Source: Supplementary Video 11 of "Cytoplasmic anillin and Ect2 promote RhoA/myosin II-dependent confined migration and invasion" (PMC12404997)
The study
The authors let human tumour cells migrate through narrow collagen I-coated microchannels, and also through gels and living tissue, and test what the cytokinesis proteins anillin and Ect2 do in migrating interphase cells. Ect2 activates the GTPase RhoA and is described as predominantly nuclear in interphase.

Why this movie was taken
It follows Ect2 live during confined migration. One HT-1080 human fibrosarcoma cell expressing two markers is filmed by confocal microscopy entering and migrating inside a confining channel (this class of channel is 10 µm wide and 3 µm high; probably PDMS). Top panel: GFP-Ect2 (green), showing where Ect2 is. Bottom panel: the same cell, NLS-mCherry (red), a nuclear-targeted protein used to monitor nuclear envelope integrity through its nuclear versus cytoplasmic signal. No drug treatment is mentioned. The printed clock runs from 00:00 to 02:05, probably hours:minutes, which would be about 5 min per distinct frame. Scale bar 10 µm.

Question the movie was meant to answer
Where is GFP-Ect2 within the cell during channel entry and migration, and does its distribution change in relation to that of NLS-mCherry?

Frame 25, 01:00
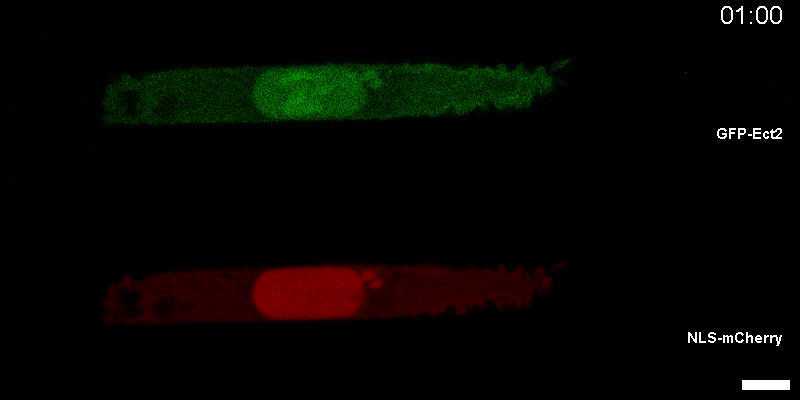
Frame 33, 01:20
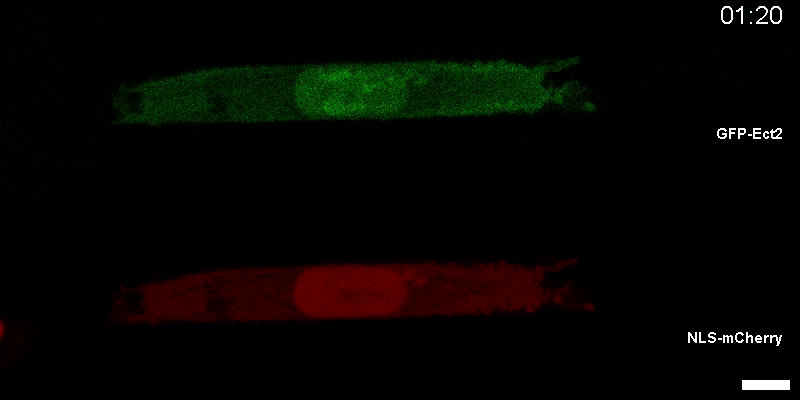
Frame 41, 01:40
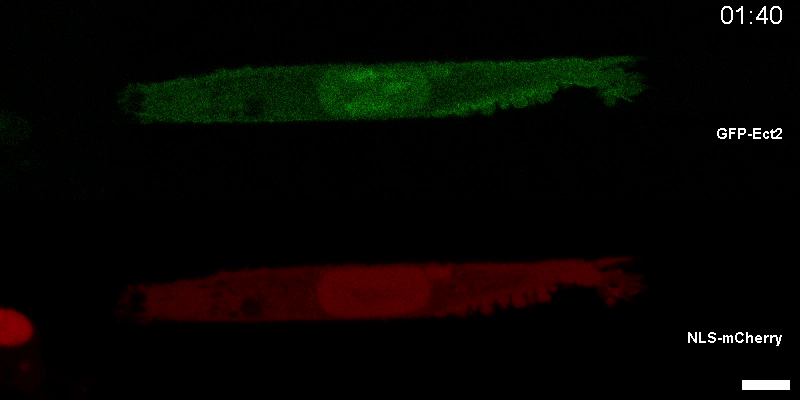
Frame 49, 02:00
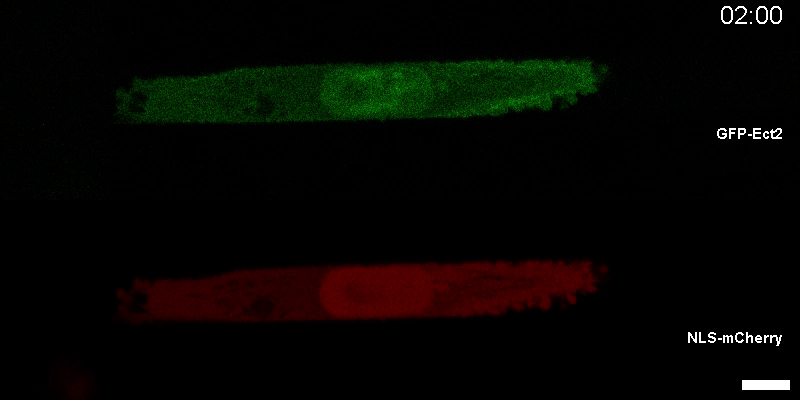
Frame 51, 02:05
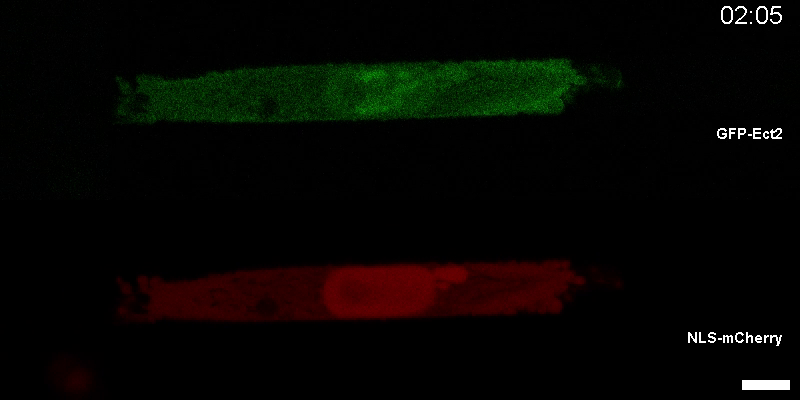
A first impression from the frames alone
Ect2 rim at the front margin of an interphase cell, not shared by NLS-mCherry and often uneven between sides. Seen: Ect2 is brighter along the front margin from 01:00, and around 01:35-01:55 the brighter strip favours the knobby, retracting side, while NLS-mCherry lacks an equivalent rim. Known: Ect2 reaches the cortex through its PH domain in dividing cells and can bind anillin. Inference: nuclear escape may place a cytokinesis RhoA activator at the cortex of a migrating cell, with local enrichment at contracting edges. A rim at the leading pole is notable because RhoA contractility is often emphasised at the rear. Ect2-specific exclusion from the interior remains a possible contribution.

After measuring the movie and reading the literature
Ect2 slightly enriched at blebbing front, already reported
In the one cell filmed, after its squeezed nucleus leaks, the division protein Ect2 becomes modestly brighter just under the bumpy front edge than a freely diffusing marker does; the paper already reports this membrane build-up, and the side preference and link to retraction did not hold up.

What could not be tested comes first: the movie shows one cell with no membrane marker, anillin or RhoA signal, so cause and tether are open. Two parts of the reader's claim came out against it: the side preference is not present in raw green (6 of 14 time points), and Ect2 at an edge neither precedes nor follows local retraction (rho about 0).

Ect2 switches on RhoA and is mostly nuclear between divisions. In this cell the squeezed nucleus leaks repeatedly. From 01:00 a green strip runs along the front flanks. Just inside the front edge GFP-Ect2 is 1.21 times the interior while NLS-mCherry is 0.96. The green/red ratio is 1.26 at the front and 1.07 on the rear flanks, higher at the front in 14 of 14 time points and in 13-14 of 14 under every blur or mask tried. The strip lies at the base of small blebs.

Part of this goes with edge shape. The ratio is 1.32 where the front is rough and 1.16 where it is smooth, against 1.08 at smooth rear edges. Matched for smoothness, the front exceeds the rear in 12 of 14 by ratio but only 9 of 14 in green alone. mCherry drops at rough edges, which makes most of the apparent side bias. Exclusion from the interior is unlikely, since the front interior has more Ect2 per mCherry than the rear in 13 of 14.

The best explanation is mild association of escaped Ect2 with membrane or cortex at the blebbing front, with edge geometry adding to it. That it copies anillin is not favoured: in two other cells GFP-anillin was stronger at the rear pole in 19 of 23 sampled times, although one had a front-flank rim.

The source paper already reports 'moderate accumulation at the plasma membrane' for this video, and Extended Data Fig. 4c, apparently this cell, shows the bright green flanks. It also notes that other Ect2 forms accumulate only mildly, and NLS-mutant HA-Ect2 looks diffuse in Extended Data Fig. 4l. The preprint called the signal uniform; earlier work in 3D matrix found Ect2 at the rear. What is left is a modest front weighting in one overexpressing cell. More Ect2 cells with a membrane marker at faster sampling would test it.

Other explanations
1. Edge geometry and imaging as the main cause, about 25%: folded membrane, thin blebs, edge blur and the coarser red channel raise green/red at rough edges. For: ratio follows roughness in 14/14, red falls at rough edges, side bias is missing in raw green (6/14), matched smooth edges give 9/14 in green. Against: equal blur of both channels leaves 1.30 front against 1.13 rear; the few rough rear bins show no rise (1.07); raw rim green is 1.18-1.25 of interior. Folded membrane would still require Ect2 to be on membrane.
2. Ect2 excluded from the front interior, about 5-10%. Against: interior green/red is higher at the front than rear in 13/14 late time points (1.05-1.32; frame 49 is 0.93).
3. Ect2 rim drives local retraction: no lead or lag at 5 min sampling; faster coupling untested.
4. Noise or repeated frames: excluded by 14 separate time points.

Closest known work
Nearest: PMC12404997 (source, opened), same movie, membrane accumulation of GFP-Ect2 after rupture reported and pictured. Left as new: only the front-over-rear weighting and position at bleb bases, in one cell.
PMC10802709 (preprint, opened): GFP-Ect2 'mostly diffuse' and 'accumulated uniformly at the plasma membrane'. Differs: uniform, not front-weighted.
PMC6863396 (passages opened): endogenous Ect2 accumulates at the cell rear in 3D matrix through caveolae and supports rear retraction. Same: Ect2 localised at one pole of a migrating cell. Differs: rear, no nuclear rupture.
PMC3325936 and PMC5177604 (abstracts only): PH-domain, anillin and membrane association of Ect2 in cytokinesis.

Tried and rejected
First crops cut off the upper half of the cell and were redone (good views 11, 12). Onset cannot be dated well: before 00:55 the thin protrusion gives few bins. Rejected: prediction of retraction; gap from wall as predictor (rho 0.05 in bins; side difference rho 0.49, p=0.07); side bias in raw green (6/14); interior exclusion; the idea in my first draft that Ect2 follows a front-dominant anillin pool (a check went against it). Caveats on the anillin test: low resolution (374x196), tips near the crop edge late in Video 6, where the last tip values (0.25-0.44) may be mask errors. The rear pole of the Ect2 cell holds vacuoles; sampled in 7 frames, relative to rear interior it was 1.04-1.26 against 1.14-1.58 at the tip.

